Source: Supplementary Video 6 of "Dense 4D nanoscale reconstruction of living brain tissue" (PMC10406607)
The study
The authors develop LIONESS, a method combining gentle STED super-resolution microscopy of extracellularly labelled living brain tissue with deep-learning image restoration and segmentation. They test whether it can be combined with molecular and activity readouts.

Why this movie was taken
It pairs a calcium recording with tissue structure in a living mouse organotypic hippocampal slice (Prox1-cre::Ai95, in which dentate gyrus granule cells express the calcium indicator GCaMP6f), in stratum lucidum of CA3. The GABA-A receptor blocker gabazine had been added. Greyscale is LIONESS with an inverted scale: extracellular dye (Atto 643) is dark, cell interiors light. It is one still image (150 nm projection) repeated in every frame, so only green carries time information. Green is GCaMP6f, confocal and single-plane, brighter when calcium rises; its blur can extend beyond the structures outlined. The authors measured a mossy fibre bouton in roughly the upper right quadrant of the corresponding figure. One panel, 7.5 × 7.5 µm, 1.25 frames per second, clock 0 to 83.2 s.

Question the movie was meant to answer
Does the calcium signal change over time under gabazine, and in which structures?

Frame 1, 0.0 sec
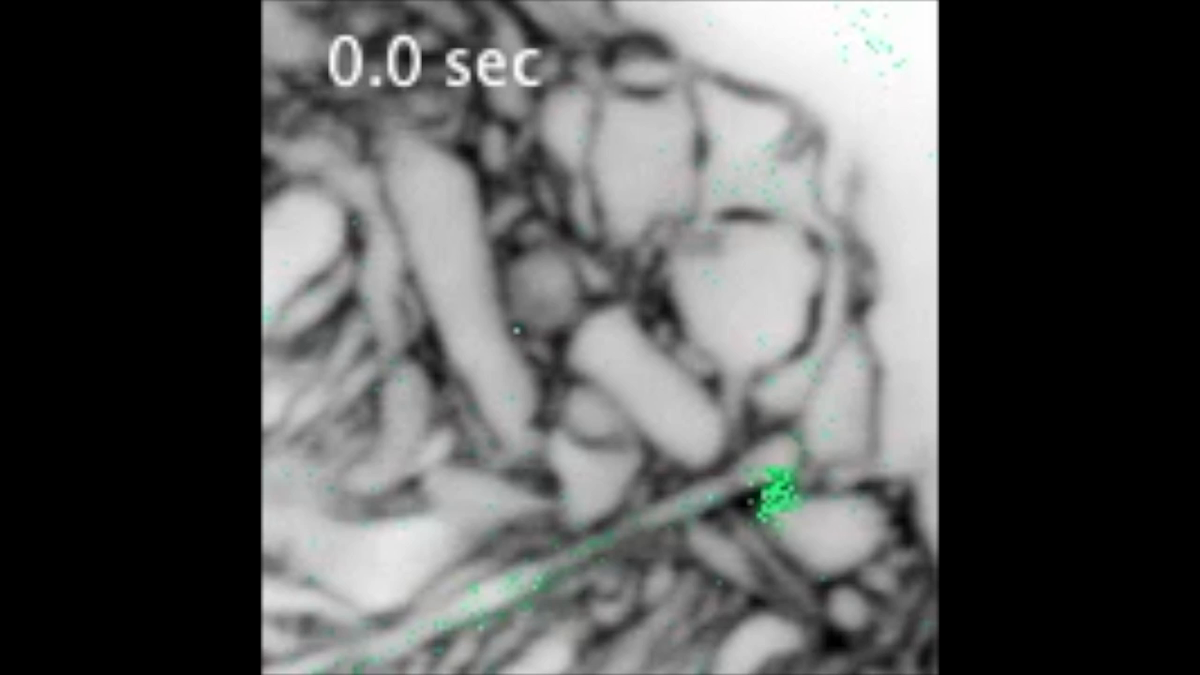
In stratum lucidum, the axons of dentate granule cells, the mossy fibres, run as thin shafts in bundles and swell into large boutons that contact thorny spines on CA3 pyramidal dendrites. A spike reaching a bouton normally opens voltage-gated calcium channels, and the calcium influx triggers glutamate release. GABAergic interneurons restrain this circuit, so blocking GABA-A receptors with gabazine should favour bursts of firing. The recording asks whether such activity appears as calcium rises in identifiable structures. Only granule cells express GCaMP6f here, so silent signal in neighbouring dendrites, glia or other axons says nothing about their calcium.

At this moment, most of the tissue appears to be near baseline. Faint, sparse GCaMP6f signal follows a thin, axon-like process, probably a mossy fibre shaft, and a weak scatter lies over the large, pale, bouton-like profiles near its far end. These profiles probably include the measured bouton, but they show no strong calcium elevation. One compact spot beside the end of the shaft is much brighter; it could be a small GCaMP6f-rich or calcium-loaded structure, or autofluorescent material. Because it overlaps a dye-filled extracellular gap, blur or a slight plane mismatch makes its owner uncertain. One frame cannot separate high calcium from high indicator content; change over time can.

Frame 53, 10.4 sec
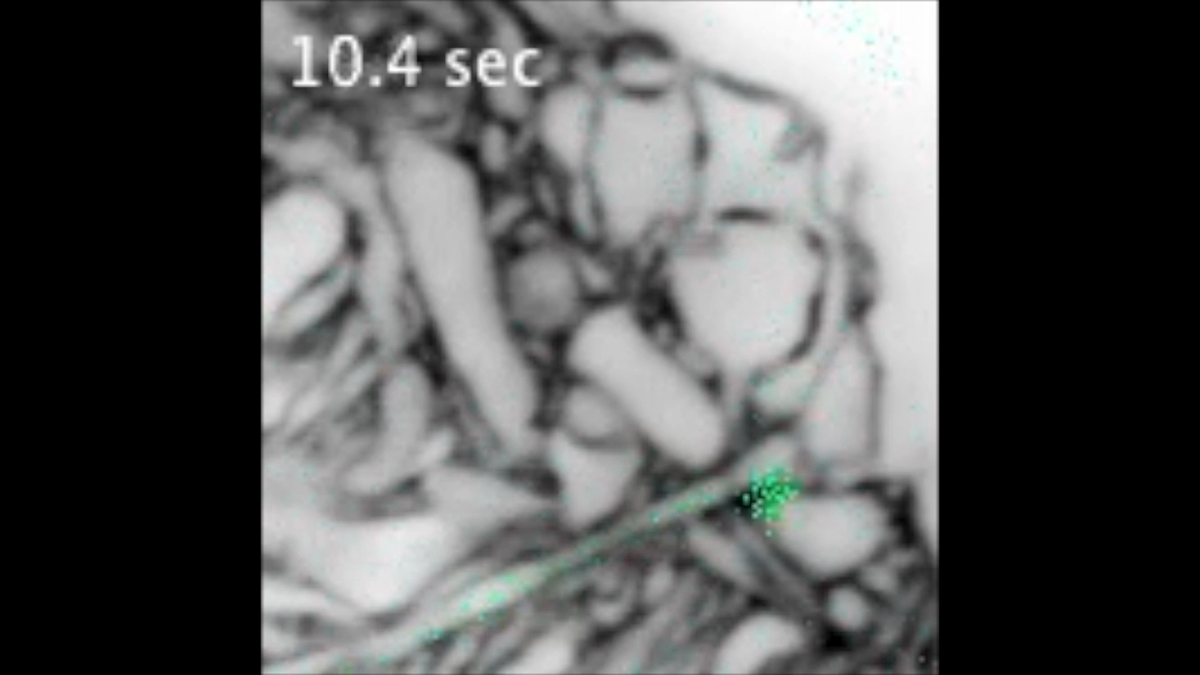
The granule-cell axons stay quiet over these ten seconds: the GCaMP6f signal along the probable mossy fibre shaft and over the large bouton-like profiles only flickers around its starting level. No burst large enough to load these structures with calcium is visible. A lone spike could still be missed, because its GCaMP6f signal can be small and largely gone within the 0.8 s between samples. Gabazine removes inhibition but does not itself make a granule cell fire. These cells rest well below threshold, and disinhibited hippocampal circuits often stay silent between bursts, so a pause of this length is unsurprising.

The compact spot beside the shaft remains bright throughout. GCaMP6f would normally fade within about a second or two of a brief burst, so this steadiness argues against a single transient. High indicator content, chronically raised calcium or autofluorescent material all remain possible.

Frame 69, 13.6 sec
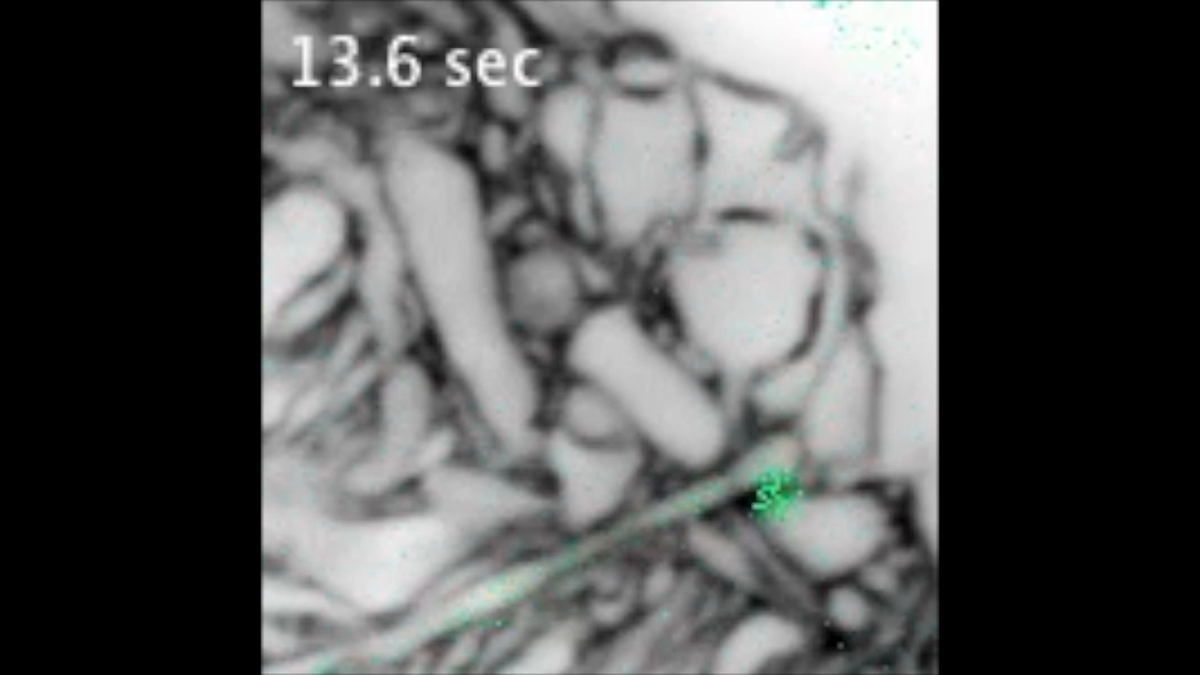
The granule-cell axons remain at rest for another 3.2 s under gabazine: neither the probable mossy fibre shaft nor the bouton-like profiles show a calcium rise beyond sample-to-sample flicker. The faint GCaMP6f signal keeps returning to the same wider stretch of the shaft, which probably reflects more indicator-filled cytoplasm there rather than local calcium entry. A second weak patch persists over the large pale profile in the corner beyond the bouton-like group, so it is probably resting indicator in that structure or blur from a labelled neighbour.

The compact spot stays in place and bright, with only its grain changing, as expected from photon noise. Its steadiness still cannot separate high indicator content, lasting calcium elevation and autofluorescence.

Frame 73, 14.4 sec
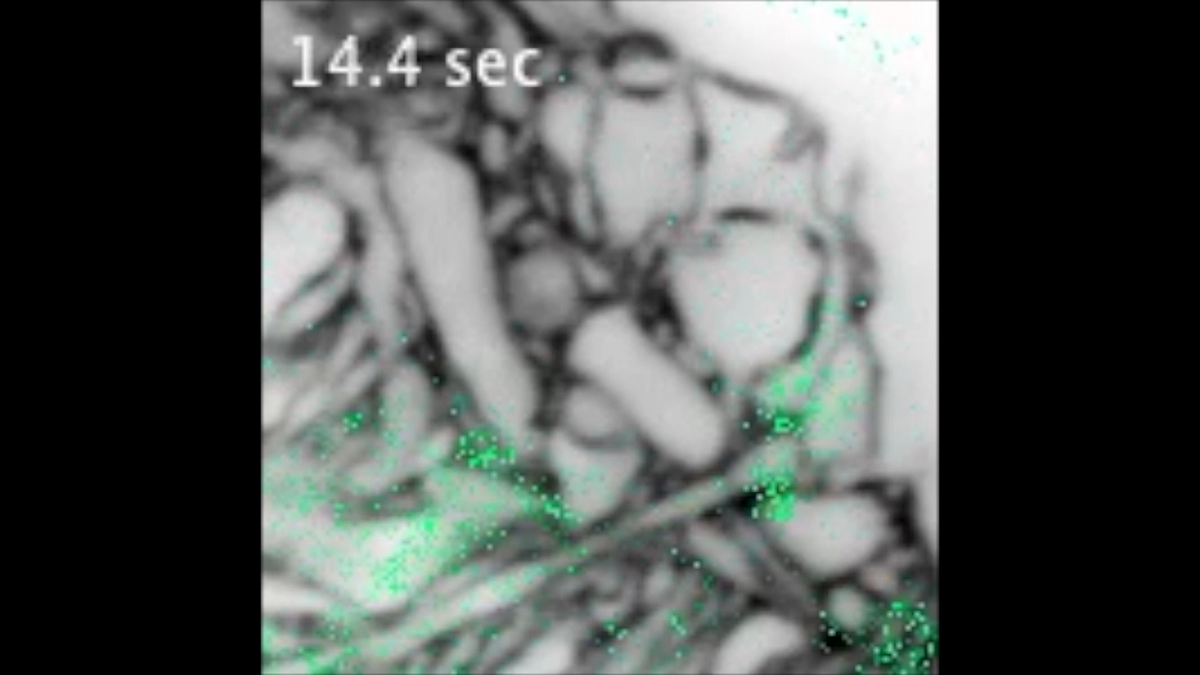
Granule-cell axons have now taken up calcium in several places at once, ending the quiet period. Within one 0.8 s sample, GCaMP6f brightens in a large pale profile and its tapering extension beside the wider stretch of the shaft, on the bouton's side of it, and in small profiles next to them. It also brightens in the lower bouton-like profiles near the shaft's end, fading upward along a thin strip beside the large rounded profile, and in small profiles in the opposite lower corner, beyond the shaft. This far exceeds the earlier flicker. Spikes probably opened voltage-gated calcium channels in many boutons nearly together, as in a disinhibited network burst, although some profiles could be branches of one axon.

The upper pale profiles stay dark. Either they lack the indicator, or they were scanned before the calcium rose; the upward fading of signal within the bouton fits a rise that began partway through a top-to-bottom scan, so this sample cannot show which profile responded first. The wider stretch of the shaft brightens no more than the tissue around it, so its own axon may not have joined. The compact spot barely changes, which favours a source independent of this burst.

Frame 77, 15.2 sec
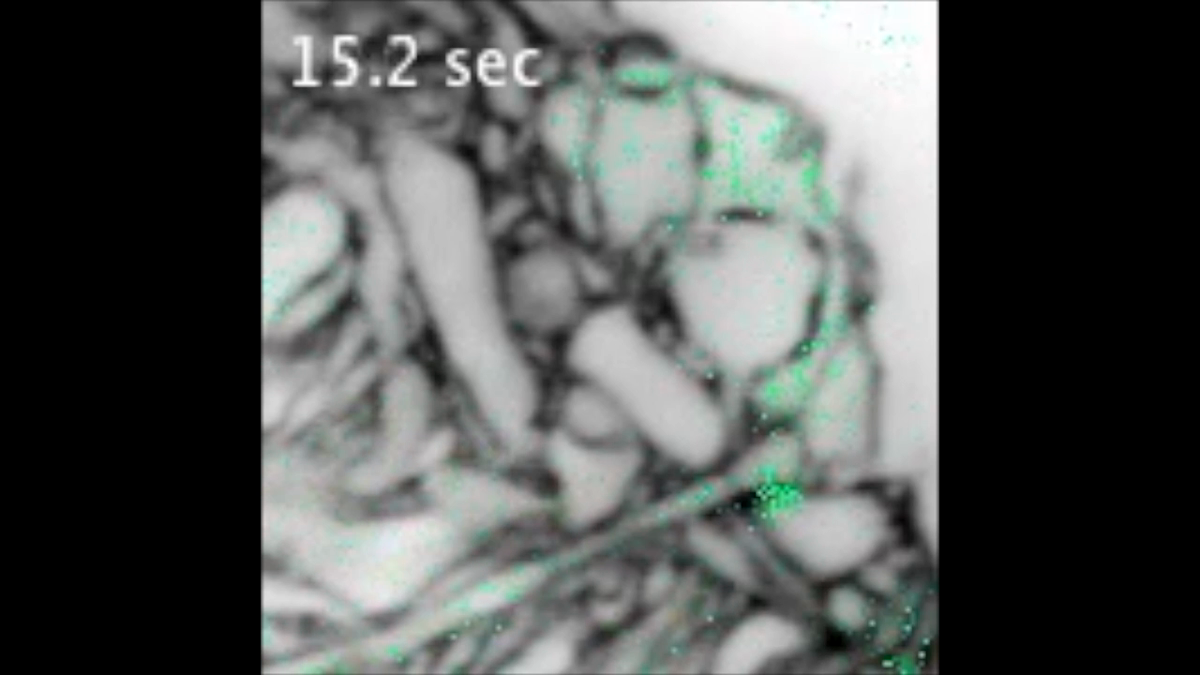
The mossy fibre bouton's calcium signal now appears in its upper profiles while its lower part is already fading. GCaMP6f brightens in the upper corner profile and more weakly in the other upper profiles, and rises in the strip next to the large rounded profile, while the lower profile drops to about 60% of the last sample. The large rounded profile remains nearly dark, fitting an unlabelled thorny spine of a CA3 cell partly wrapped by a granule-cell bouton, although one plane cannot prove continuity.

A spike crosses a few micrometres in far less than a millisecond, so slow spread is unlikely. A separate pale profile beyond the long pale process, level with the bouton's upper part, also brightens only now. Unconnected structures at the same height sharing the delay suggest that the image is scanned from top to bottom and that all of this tissue rose together midway through the previous scan. Separate spikes remain possible.

The large pale profile beside the shaft has lost over 90% of its rise within 0.8 s, which favours a brief burst or single spike followed by calcium buffering and extrusion. The opposite lower corner still holds about 40% of its rise. The compact spot persists, still apparently independent of the burst.

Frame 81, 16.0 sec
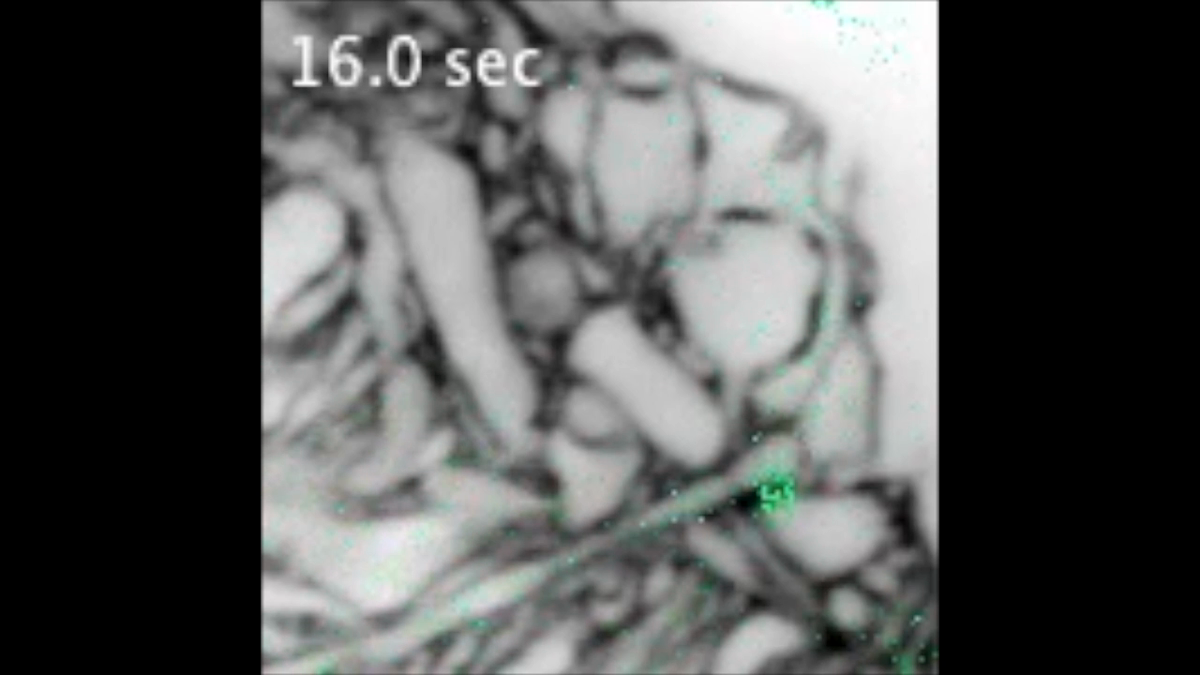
The mossy fibre bouton is ending its calcium transient: GCaMP6f has fallen to about an eighth of its rise in the upper corner profile and about 15% in the lower ones, with a little more left along the strip beside the large rounded profile. The opposite lower corner keeps about a quarter of its rise. Nearly all of the bouton's response spans two samples, so the axon probably fired one spike or a short cluster and then stopped. Sustained firing would have kept calcium entering and the indicator bright. In mossy fibre boutons elsewhere, calcium after a single spike decays with a time constant of about half a second (PMC7685170), which fits this pace.

Granule-cell axons are known to be rich in the calcium buffer calbindin; buffering, followed by membrane pumps and exchangers, probably lowered free calcium here. GCaMP6f releases calcium slowly, so free calcium probably fell faster than the signal. The faint strip may be the tail of that decay or simply resting indicator.

No profile shows a new rise, and nothing suggests a prolonged seizure-like discharge despite gabazine. The compact spot outlasts the event, further evidence that it is not reporting this transient.

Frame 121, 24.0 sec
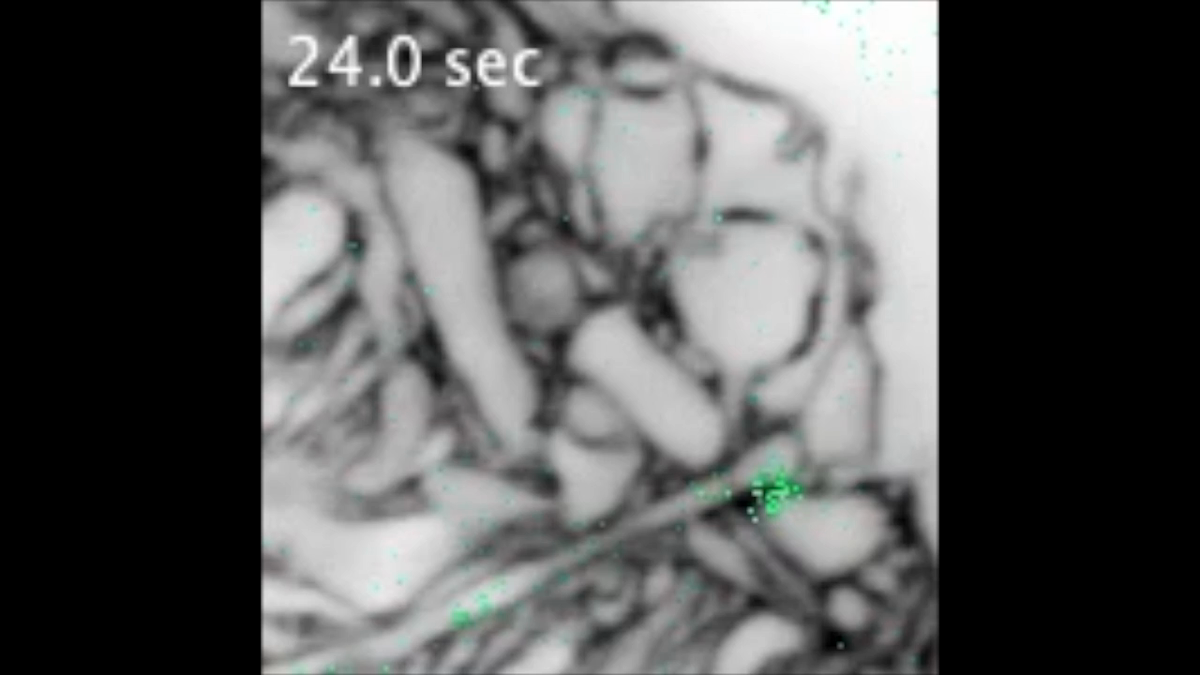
The granule-cell axons have returned to rest and stay there for about eight seconds. Within roughly two seconds of the last sample, GCaMP6f loses the faint remainder along the strip beside the large rounded profile and in the opposite lower corner, and neither returns. The strip's leftover signal was therefore probably the tail of the transient rather than resting indicator, as calcium was cleared and GCaMP6f slowly released its bound calcium.

No second burst follows, so blocking GABA-A receptors has not produced continuous firing here. In other disinhibited hippocampal networks, bursts are separated by silent periods while potassium-driven afterhyperpolarisation wanes and depleted synapses recover; something similar may operate here, but one event cannot establish a rhythm.

The wider stretch of the shaft shows a small patch of GCaMP6f signal now, but similar patches came and went there during the quiet, so it is probably resting indicator with photon noise. The compact spot remains bright.

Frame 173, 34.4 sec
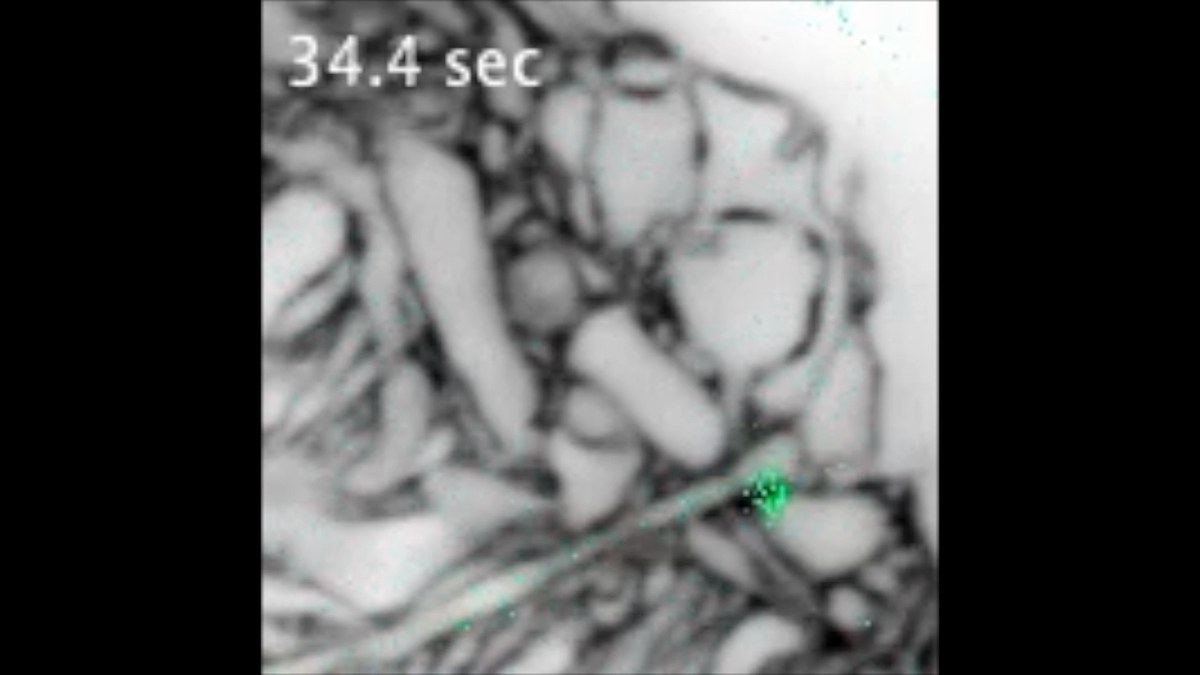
The granule-cell axons stay at rest for another ten seconds, so the boutons that took up calcium around 14-15 s have now gone about 18 s without a visible repeat. GCaMP6f over the bouton-like profiles, along the strip beside the large rounded profile and on the probable mossy fibre shaft only flickers at the resting level. The upper corner profile looks slightly brighter at times, but no more than in the earlier quiet period. A single-spike response lasting one sample could still go unnoticed.

The burst left no lasting calcium elevation, which suggests that pumps and exchangers fully restored the boutons' resting level. This silence exceeds the few seconds many afterhyperpolarisations last in other neurons. Recovery may therefore no longer be the only limit; the granule cells may simply be waiting for enough excitatory drive, since gabazine removes inhibition without supplying excitation.

The compact spot remains bright and in place, still consistent with a source independent of the burst.

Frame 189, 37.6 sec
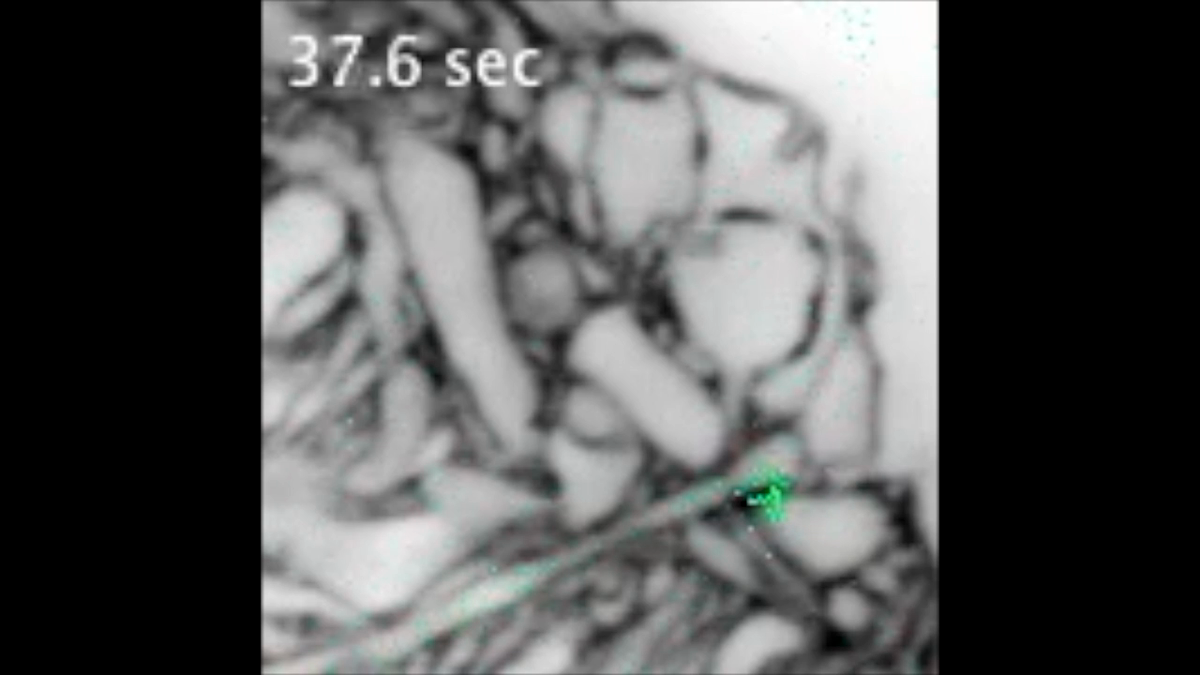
The granule-cell axons remain at rest for another 3.2 s, now about 21 s after the transient faded. GCaMP6f over the bouton-like profiles, the strip beside the large rounded profile and the probable mossy fibre shaft stays within its earlier flicker, so there is no sign that calcium entry is building toward a second burst. Disinhibition still appears only permissive here: without enough excitatory drive, these axons probably stay silent.

The weak patch over the large pale corner profile persists in every sample but stays confined to a small part of it. A soluble indicator such as GCaMP6f should spread through a continuous cytoplasm, so this patch more likely comes from a labelled axon or bouton just above or below than from the large profile itself, which may be an unlabelled CA3 dendrite or cell body.

The compact spot stays bright, changing only in grain.

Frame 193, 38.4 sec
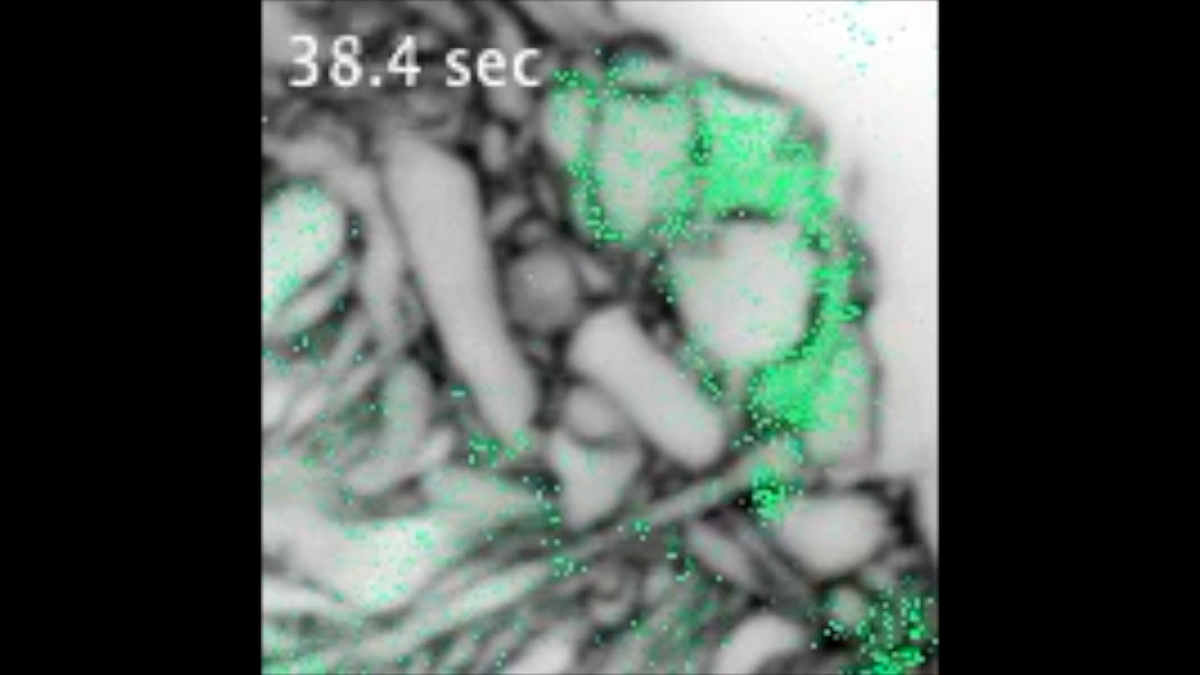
A second burst has reached the granule-cell axons, 24 s after the first. Within one 0.8 s sample, GCaMP6f rises from rest across the mossy fibre bouton: strongly in the upper corner profile, the strip beside the large rounded profile and the lower profiles, and more weakly in the other upper profiles. This nearly simultaneous rise fits a spike opening calcium channels throughout one connected bouton, and supports scan timing as the reason its upper part seemed to lag before.

The rounded profile again stays nearly dark while signal curves around it, strengthening its reading as an unlabelled CA3 spine. The neighbouring upper profile is also brighter at its rim than in its core, so the bouton may enclose a second spine there.

The opposite lower corner responds too. Weaker signal returns in the large pale profile and its extension beside the shaft, in the pale profile beyond the long process, and as scattered points in the neuropil beyond the shaft, so several axons probably fired together in a disinhibited network burst, although branches of one axon or out-of-plane blur could contribute. The wider shaft stretch and compact spot again show no comparable rise.

